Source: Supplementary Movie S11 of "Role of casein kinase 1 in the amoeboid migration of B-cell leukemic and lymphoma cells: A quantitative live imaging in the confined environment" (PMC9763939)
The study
The authors confine human B-cell leukemia and lymphoma lines between a dish and an agarose gel, film them live, track their nuclei, and test what inhibitors, chemokines and surface coating do to their movement.

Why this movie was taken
It is one of a set comparing untreated and inhibitor-treated cells. It should show MEC-1 cells (a chronic lymphocytic leukemia line) with 10 µM PF670462, an inhibitor of casein kinase 1, in the gel. Separate movies show the solvent control and a ROCK inhibitor. Grey is transmitted light (phase contrast in the paper's tracking method); blue is Hoechst 33342, marking nuclei. Single panel, one image every 10 s for 120 frames; the clock (min:s) runs from 00:00 to 19:50. Scale bar 50 µm.

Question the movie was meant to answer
How do confined cells move, and what shapes do they take, in the presence of this inhibitor?

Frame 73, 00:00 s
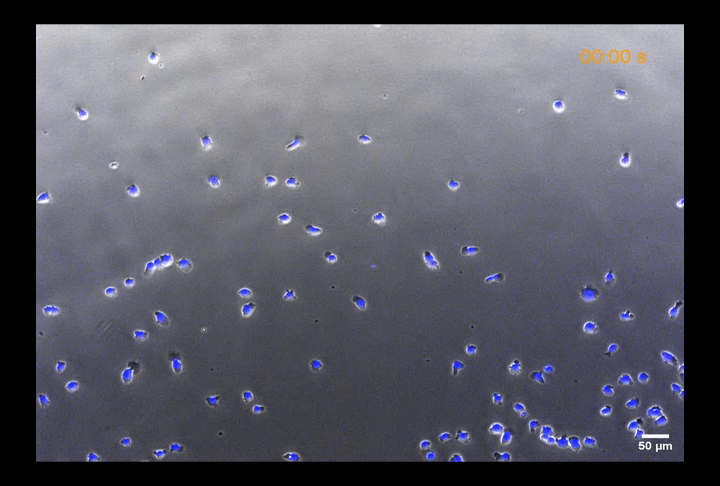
These are MEC-1 cells, a human chronic lymphocytic leukemia line, squeezed between a dish and an agarose gel in 10 µM PF670462; the movie's title card names both. In other confined leukocytes, amoeboid movement needs little adhesion: actin polymerization or pressure-driven blebs push the front out, while myosin II, activated through RhoA and ROCK, contracts the cortex and rear and helps bring the bulky nucleus along. Casein kinase 1 δ/ε acts in non-canonical Wnt signalling, partly by phosphorylating Dishevelled (PMC4156093). In earlier work PF670462 blocked chemotaxis and the acquisition of polarity in leukemic B cells (PMC7730698). So the movie asks whether treated cells can still form protrusions, hold one axis and turn shape change into displacement.

The cells are already unevenly polarized. Many are compact, with the Hoechst-labelled nucleus filling most of the body and only short, phase-dark knobs or lobes at the margin. Others are elongated, with the nucleus toward one end and a dark, nucleus-free extension at the other, so the inhibitor has not abolished asymmetry. Those extensions could be leading protrusions or trailing uropods; only movement will tell. One cell has an unusually broad nucleus, perhaps because it is flatter or has more DNA. Most cells sit singly, with a few touching at left and in the crowded corner, so most have room to migrate independently. Speed and persistence cannot yet be judged.

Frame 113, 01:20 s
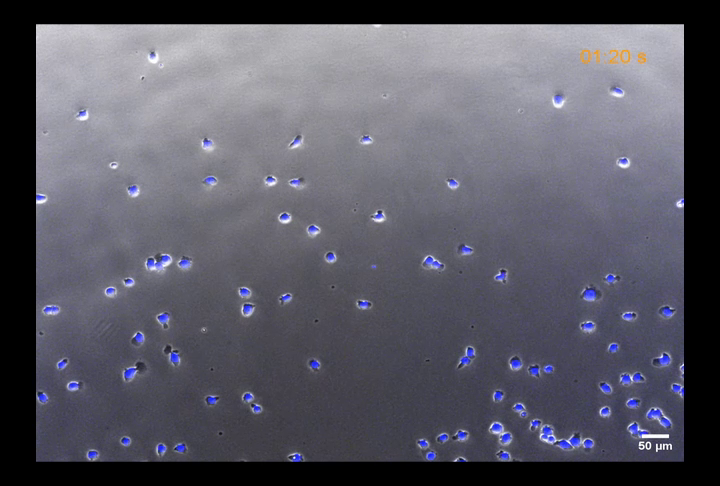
The cells still make and withdraw protrusions within tens of seconds, but they turn this activity into movement unevenly. In the right half, one elongated cell splits its nucleus-free end into two dark lobes by 00:40, and its nucleus then follows by roughly 15 µm. That end is therefore a front, with two sites probably competing to lead. At lower left another nucleus follows its dark knob by about 10 µm while the knob breaks up. A cell beside the crowded corner instead carries its dark extension behind as it moves up to touch a neighbour, so the extensions flagged earlier can be either fronts or uropods.

Other cells retract without travelling: one keeps its thin tail until about 00:40, then rounds up by 01:00 with its nucleus nearly in place. Actomyosin contraction probably drives this, so contractility appears intact. The broad-nucleus cell keeps its dark cap but barely shifts, and many compact cells also stay put; the typical nucleus moves only about 3 µm. In this short interval the deficit, if there is one, looks more like unstable polarity than failed protrusion, but only the control could show that.

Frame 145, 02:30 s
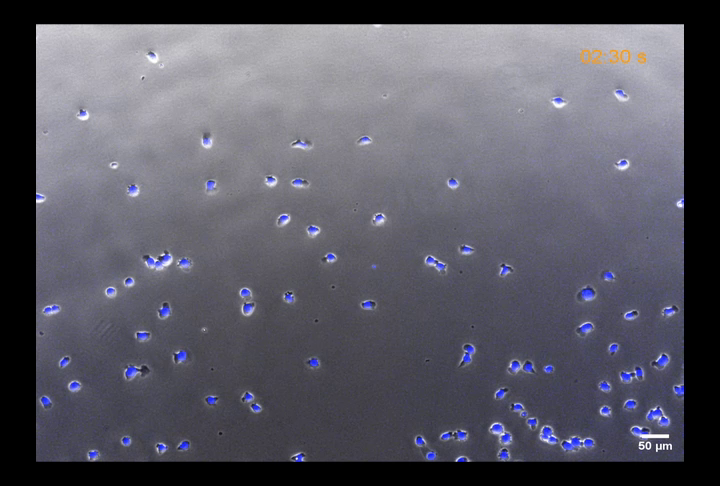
The cells still polarize and travel, but many hold an axis only briefly. In the right half, the two-lobed cell drops the lower of its rival lobes by 01:30–01:40 and turns along the upper one, moving about 13 µm. It then spreads that front into two opposed lobes by 02:20, giving a T shape. So one contest between sites of actin growth or blebbing is settled and another opens within a minute. Just above the crowded corner, another cell tapers into a pointed rear by 02:10 and closes on its neighbour until they touch, a clearer front–rear axis.

At lower left, the cell that had followed its dark knob now withdraws it, leaving a remnant by about 02:10, while its nucleus shifts roughly 15 µm to the side and a faint lobe opens there. A former front has become a rear, which myosin II probably pulls in.

Elsewhere shape change brings little displacement. A nearby cell keeps its large nucleus-free lobe, now joined by a narrower neck, while its nucleus barely moves. The broad-nucleus cell shifts its dark margin and creeps only about 5 µm. Persistent polarity is therefore possible here, though its frequency relative to controls remains unknown.

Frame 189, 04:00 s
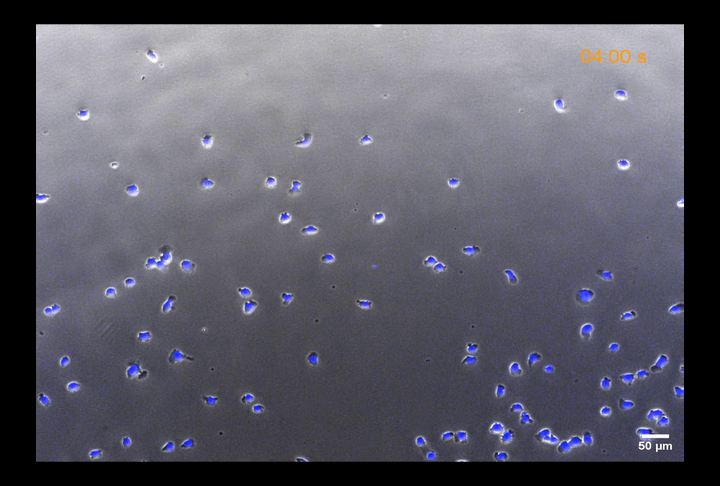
The cells can settle a contest between fronts and then move. The T-shaped cell in the right half arches between its two opposed lobes until about 03:20, then loses one and draws out along the other by 03:40, and its nucleus shifts about 14 µm over the interval. One site of actin growth or pressure-driven outflow has probably won while cortical contraction pulled in the loser. Such turns could serve exploration as well as reflect weak polarity.

Protrusion and nuclear transport still come apart elsewhere. Near the right edge, a cell pushes out a long nucleus-free extension by about 03:00–03:20, then shortens it by 04:00 with its nucleus almost in place. At lower left, a cell draws out a thin process by 03:40 and opens a dark lobe on the opposite side by 04:00, its nucleus drifting about 8 µm toward that lobe; the process may therefore be a tail.

The contact above the crowded corner does not last, because one partner travels on. The tapered cell slides past its neighbour and moves about 18 µm, elongated again by 04:00 behind a dark front, while the neighbour stays round and in place. This suggests weak adhesion. The broad-nucleus cell only redistributes its dark margin and creeps a few micrometres.

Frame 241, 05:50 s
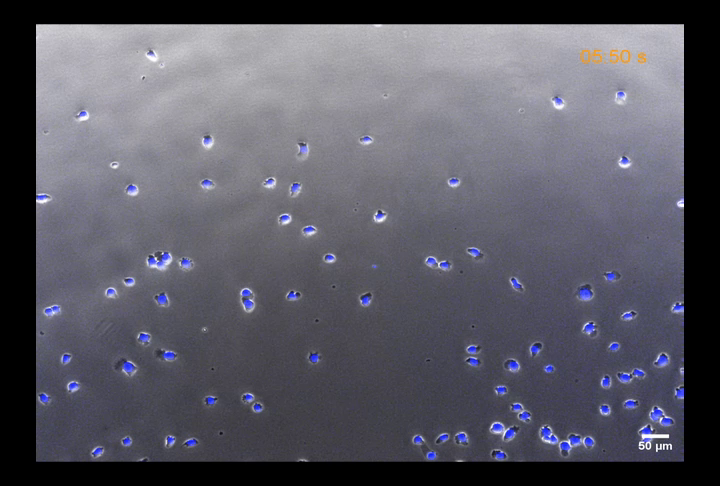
Some cells now keep one axis long enough to carry the nucleus forward. The formerly T-shaped cell stays elongated and advances about 18 µm; its leading end forks at about 05:30 but narrows again by 05:50, so a rival front no longer costs it its course. Above the crowded corner, the cell that slid past its neighbour moves about 16 µm farther behind a dark front with a tapering rear, consistent with protrusion at one end and myosin II contraction at the other.

At lower left, the thin process proves to be a tail: the cell retracts it while its nucleus shifts roughly 15–20 µm the opposite way, behind a broad dark front. Its neighbour also loses its necked knob by about 04:30 and spreads a broad lobe on the opposite side, its nucleus following by about 10 µm, probably by reversing polarity.

The cell near the right edge extends again until about 04:30, then becomes compact by about 05:30 almost in place. The broad-nucleus cell still only reshapes its margin. Commitment, rather than protrusion itself, still separates travellers from stationary cells, though without the control this cannot be credited to the inhibitor.

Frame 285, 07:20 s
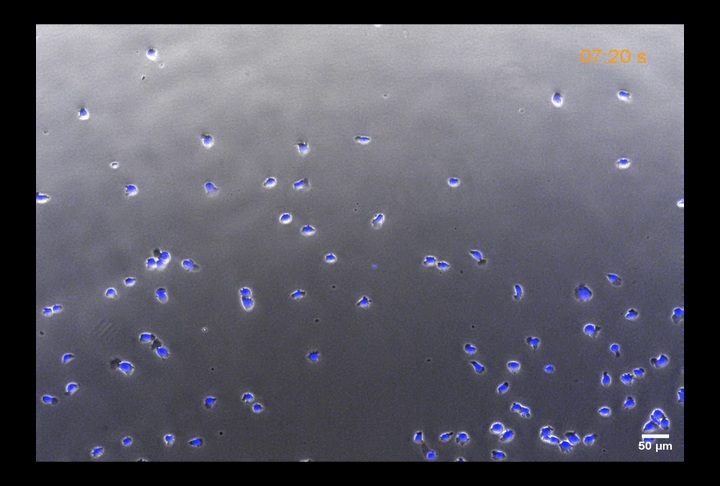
The cells still commit to an axis for a minute or more, yet rival fronts keep reopening. The formerly T-shaped cell remains elongated and carries its nucleus another 15 µm or so, then bends by 07:20, so it is steering while keeping one body axis. Just above the crowded corner, the dark-fronted cell broadens its front from 06:20 into two lobes over a tapering rear, then draws the rear in. Its nucleus still gains about 14 µm, hardly less than before, so dividing the protrusive outflow did not stop the rear from being pulled along.

At lower left, the cell with the new dark front follows it another 13 µm until the front meets its neighbour, confirming that the old thin process was a tail. The nearby broad-lobed cell keeps its lobe but moves its nucleus only about 5 µm, so a stable front alone is not enough: lobe, grip and nuclear transport must probably be coupled. The broad-nucleus cell still only reshapes its margin.

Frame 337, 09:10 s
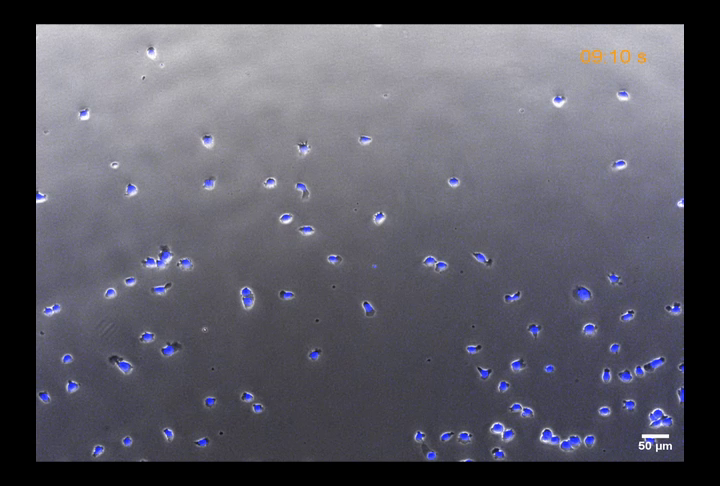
The cells that travel are still those that coordinate one front with one rear. Just above the crowded corner, the two-lobed cell carries its nucleus about 23 µm. Its rear draws out into a thin tail by 08:30–08:50, which shortens by 09:10, probably through myosin II contraction after the rear lagged or stuck. Divided fronts therefore need not stop migration. The formerly T-shaped cell swings its body axis and turns its course sideways, yet still gains about 15 µm. Between the two, a spindle-shaped cell in the right half advances about 8 µm behind one dark lobe.

Polarity collapses elsewhere. Beside the broad-nucleus cell, a neighbour spreads a large nucleus-free lobe by 07:50, withdraws it, and by 09:10 bears several small points around a barely displaced nucleus, perhaps because protrusive activity has lost its single dominant site.

At lower left, the two touching cells separate: one now extends its lobe away from the former contact and shifts about 12 µm. Contact may have redirected it, but spontaneous repolarization could look the same. The broad-lobed cell beside them narrows its lobe yet stays put.

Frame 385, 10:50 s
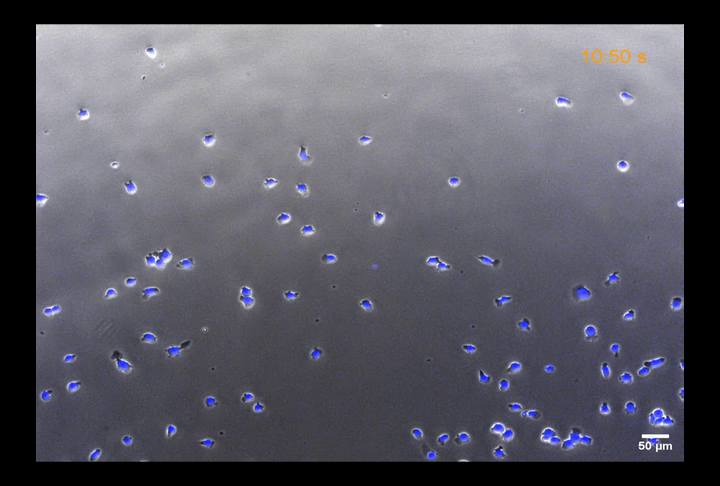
The cells keep switching between a travelling, single-axis shape and a stationary, many-pointed one, and rear withdrawal goes with successful movement. The formerly T-shaped cell, now heading sideways, stretches both body and nucleus and trails a thin process by 10:00–10:10, then shortens it by 10:50 with a dark lobe at the opposite end, a net nuclear shift of about 19 µm. The nucleus is probably deformed by front–rear tension, and myosin II probably pulls in the tail. The cell that came up from the crowded corner follows with about 21 µm, although its outline is often spiky, so points alone do not stop travel. At left, another cell loses its dark extension by about 10:00 and its nucleus shifts roughly 18 µm the other way.

Polarity also arises and collapses. In the upper centre, a many-pointed cell gathers its points into one dark end and moves about 13 µm away from it, so the points seem to have become a rear. The cell next to it withdraws its lobe and rounds up in place. Multiple points are therefore a reversible state. The spiky neighbour of the broad-nucleus cell, however, stays spiky and nearly stationary.

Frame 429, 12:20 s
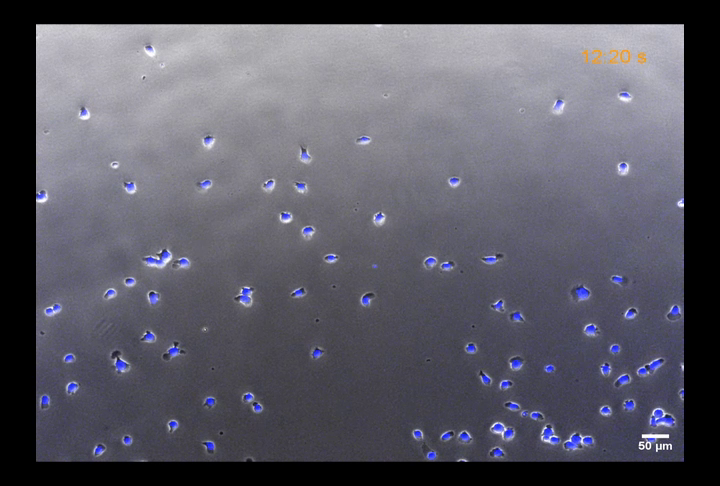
The cells are still switching between one dominant axis and several competing sites, in both directions. The spiky neighbour of the broad-nucleus cell loses its points and elongates behind one dark lobe by 11:30–12:00, though its nucleus gains only about 10 µm. The formerly T-shaped cell does the reverse: it shortens, becomes three-pointed by about 11:40 and is still three-pointed at 12:20, having gained about 15 µm. At lower left, another swaps its long nucleus-free extension for several lobes by about 11:30–12:00, with its nucleus nearly in place. One actin- or bleb-driven site probably gains or loses its ability to suppress the others.

Travel again goes with ordered polarity: the cell from the crowded corner, now approaching the three-pointed one, shifts roughly 20 µm, ending with a dark process behind it. At the right edge, above the cell that earlier extended without moving, another cell spreads a broad front by 12:00 and follows it about 12 µm.

In the centre, two touching cells part by about 12:00, again suggesting weak adhesion. Whether such switching is commoner than in untreated cells needs the control.

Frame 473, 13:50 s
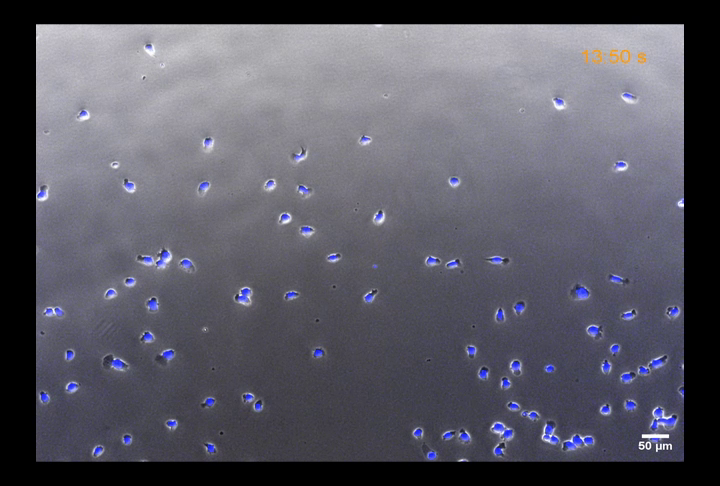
The cells can rebuild one axis from a many-pointed state within about a minute, and displacement follows. In the right half, the two main travellers meet: the formerly T-shaped cell and the one from the crowded corner come within about 30 µm, nucleus to nucleus, at 13:00, where their margins almost meet. Both are briefly many-pointed, then each resumes broadly its old course past the other. One draws out a narrow upper end by 12:50–13:00, then shortens it as its nucleus moves about 18 µm the other way, marking that end as a tail. The other withdraws its lower point and moves about 17 µm behind a dark lobe. One protrusive site has probably become dominant in each while myosin II pulled in the opposite end; the near-contact neither stopped nor reversed them.

At lower left, the multi-lobed cell merges its activity into one broad lobe, and its nucleus follows about 12 µm. The right-edge cell does the opposite: it stretches, withdraws its broad front and becomes compact by about 13:50, so its recent advance did not continue.

The spindle-shaped cell keeps one dark lobe ahead and a thin process behind and glides about 10 µm, slower than the two travellers but without losing its axis.

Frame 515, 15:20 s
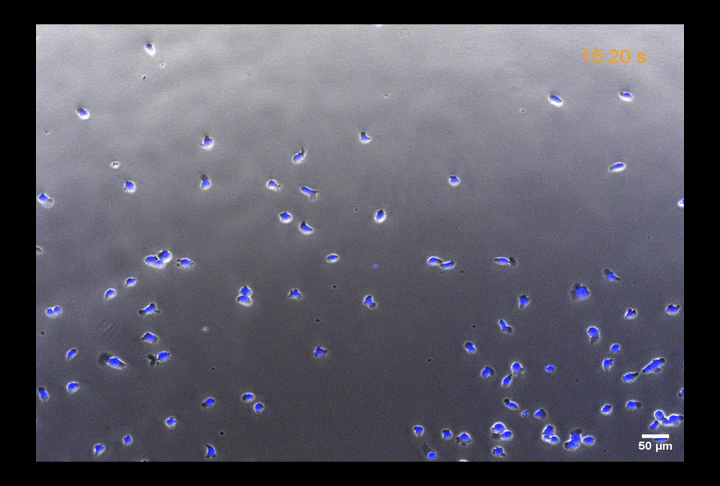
Cells that had resolved onto one axis now hold it. The two travellers that passed each other keep going, gaining about 21 and 14 µm in opposite directions. The spindle-shaped cell advances another 12 µm behind its dark lobe, close to its earlier pace, with only a short rear process by 15:20. Beside the broad-nucleus cell, another cell reverses: it opens a lobe opposite its old dark extension by about 14:20–14:30, thins that extension into a tail and shifts about 10 µm, probably as contractility shifts to the former front.

Other protrusions fail to lead. The right-edge cell swells a lobe until 14:50, then withdraws it; a cell below the broad-nucleus cell enlarges and shrinks its lobe around a nearly fixed nucleus. At lower left, one broad front breaks into several lobes by 15:20.

Contacts form and break. Near the right edge, three cells form a chain by about 14:20, but the lowest is pulling away by 15:20, joined at most by a thin process. In the centre, the cell that had left its partner returns about 10 µm and touches it again by 14:40–15:00.

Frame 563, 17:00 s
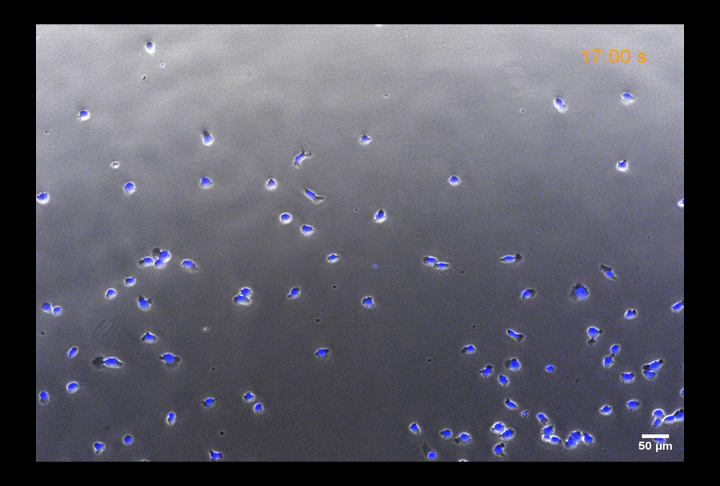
The cells that commit to one axis keep travelling, while rival fronts elsewhere stall. The downward-moving traveller stays elongated and carries its nucleus about 24 µm, bending by 17:00. The upward-moving one spreads a two-cornered front by 15:50, becomes many-pointed, then resolves onto one lobe by 16:40. It still gains about 15 µm on almost the same course, so its leading site was probably re-selected without a real turn. The spindle-shaped cell adds about 11 µm.

At lower left, the multi-lobed cell loses its lobes on one side and opens a broad lobe opposite by 16:40; its nucleus shifts about 10 µm that way, so protrusion and contraction have probably swapped ends.

Protrusion still fails to pull elsewhere: below the broad-nucleus cell, one cell narrows its lobe into a necked knob around a fixed nucleus. In the upper centre, one cell forks the dark end that had pointed away from its last advance, with little displacement, so this is probably a rear; the cell just below it moves about 10 µm toward its own forked end.

Near the right edge, the remaining pair from the chain shifts from end-to-end to side-by-side, so contact can persist while the cells slide.

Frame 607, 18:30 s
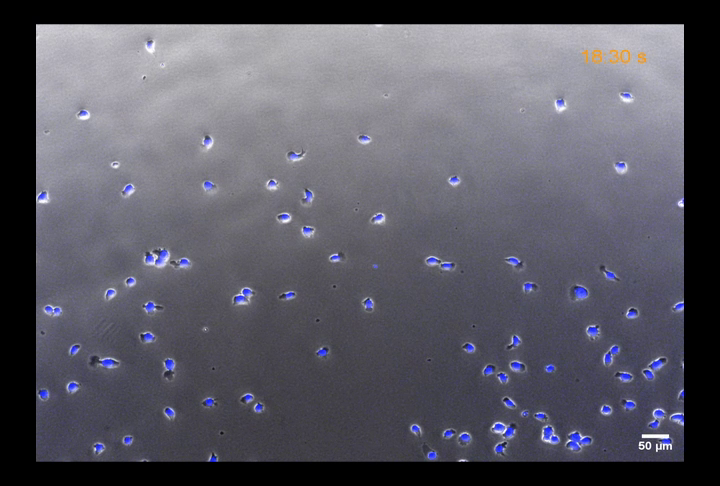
The cells again lose and re-select their dominant ends, and the two long-distance travellers slow. The downward-moving one folds into a bent shape by 17:40 and ends with a narrow process that is split at about 18:10–18:20; its nucleus gains about 12 µm, half its previous advance. The upward-moving one gathers a broad front over a tapering rear by 17:40, advances about 13 µm, then splays a lobe mainly to one side by 18:30. Rival sites have probably reopened in both, yet neither stops. The typical nucleus elsewhere moves only about 3 µm.

In the upper centre, the forked end reduces to one curved tail as the nucleus moves about 10 µm away from it, consistent with myosin II-driven retraction of a rear.

At lower left, a cell swings its activity into one downward lobe, and its nucleus follows about 11 µm, so this lobe does lead. Below the broad-nucleus cell, the necked knob is withdrawn by 18:20, leaving a spiky, stationary cell, so that protrusion never led. The sliding right-edge pair is almost parted, again suggesting weak adhesion.

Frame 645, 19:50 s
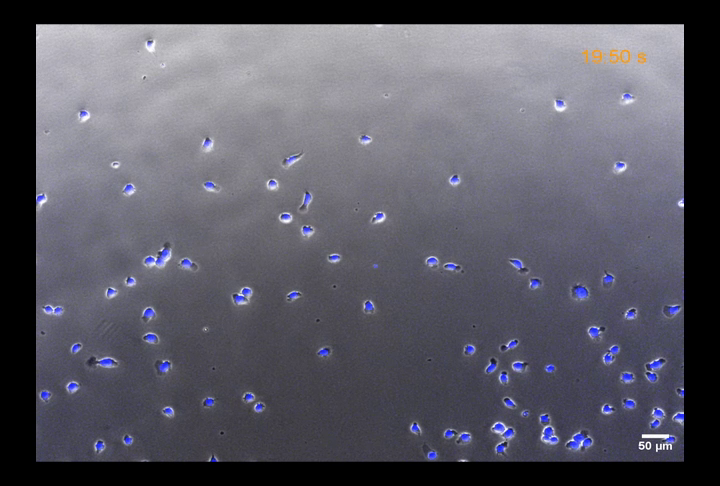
The cells end the movie as they began it, still polarizing quickly but converting only some of that activity into travel. At lower left, a cell withdraws its two opposed processes and its nucleus shifts about 11 µm across their old axis, so a new front can open between losing ones. Its neighbour swings its lobe from below to the side, and its nucleus also gains about 11 µm. At the right edge, a cell spreads a broad front by 19:20–19:30 and its nucleus follows about 12 µm. The two main travellers still gain about 9 and 13 µm.

Beside the broad-nucleus cell, another cell reverses: it opens a faint broad lobe opposite its necked process from about 19:00, shrinks that process by 19:50, and its nucleus follows the new lobe by about 7 µm. Protrusion and contraction have probably swapped ends again.

Elsewhere shape outruns transport. In the upper centre, two cells stretch into spindles by 19:30, but their nuclei move less than 10 µm. The broad-nucleus cell only reshapes its margin, moving about 1 µm.

Protrusion, retraction and repolarization therefore persist with casein kinase 1 inhibited, but long, sustained travel belongs to few cells.

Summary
These are MEC-1 leukemic B cells, confined and treated with 10 µM PF670462. They move when one dominant protrusion, rear withdrawal and nuclear transport line up. Protrusion probably uses actin growth or blebbing, and myosin II probably pulls in the rear, but neither was labelled. Protrusions formed and withdrew within tens of seconds from start to end, yet most nuclei went almost nowhere. Of 72 nuclei followed for nearly the whole movie, 43% never strayed more than 10 µm from their start, and the median net shift was about 10 µm.

A few cells did most of the travelling. The cell above the crowded corner moved upward about 167 µm net. The right-half cell settled a two-lobed front by 01:40, formed a T by 02:20, settled again by 03:40 and covered about 126 µm net, at first sideways and then downward. These two passed each other near 13:00, both briefly many-pointed, and each kept roughly its course; both slowed after 17:00 but did not stop. A spindle-shaped cell in the right half reversed by about 03:30, then glided steadily the other way behind one dark lobe, about 86 µm net. The broad-nucleus cell crept about 15 µm, nearly all in the first four minutes.

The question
The movie shows that treated cells still move, but mostly in short, slow, often redirected episodes. They take compact, spiky, forked or T-shaped, lobed, and elongated front–rear forms. The frames at 02:30 and 04:00 show front competition and its resolution, 09:10 shows travel with tail withdrawal, 12:20–13:50 show collapse and rebuilding of one axis, and 19:50 shows elongated cells whose nuclei barely moved.

The paper's DMSO movie of MEC-1 cells allows a comparison. There the median nuclear speed, sampled each minute, is about 5.7 µm/min, against 2.6 µm/min here, and the median net shift is about 46 µm, against 10 µm. About 67% of DMSO cells stray more than 40 µm, against 17% here, and DMSO paths are straighter (net over path about 0.5 against 0.25). The slowness does not come from the crowded corner, since cells outside it are just as slow. A second leukemic line, HG-3, differs in the same direction but less: 4.6 µm/min with the inhibitor, 5.9 with DMSO. This fits reduced speed and displacement with casein kinase 1 inhibition, and earlier reports that PF670462 blocks polarity acquisition and chemotaxis in leukemic B cells (PMC7730698). It is one movie per condition, with a sparser DMSO field, so it is not proof. Spiky, lobed and elongated cells also occur in DMSO; their frequencies were not compared.

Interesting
First, the response is uneven: the two best travellers, at about 11 µm/min, exceed the typical DMSO speed, while many cells nearly stand still. Incomplete inhibition, differences in casein kinase 1 dependence or differences in confinement could explain this. The unevenness is clear, the cause is a guess. Dose series with a readout of Dishevelled phosphorylation, and gel height measured under each cell, would help.

Second, at lower left one cell withdraws a necked lobe at about 04:00–04:30, opens a broad one on the opposite side, keeps it to the end, and follows it by only about 30 µm between 10:50 and 19:50. Protrusion may be stable before it is well coupled to substrate or nucleus. I am moderately sure of the pattern, less of the cause. Imaging F-actin, myosin II and traction while varying coating would test this.

Third, contacts differ in stability. A left-hand cluster stays together throughout, and a centre-left pair stays joined from about 05:20. A pair in the centre parts at about 12:00, touches again by 15:00 and parts again near the end. Selective adhesion, perhaps through LFA-1 and ICAM-1, or simply low motility could explain this; a pair also stays together in the DMSO movie. Blocking antibodies and contact-lifetime tracking would help.

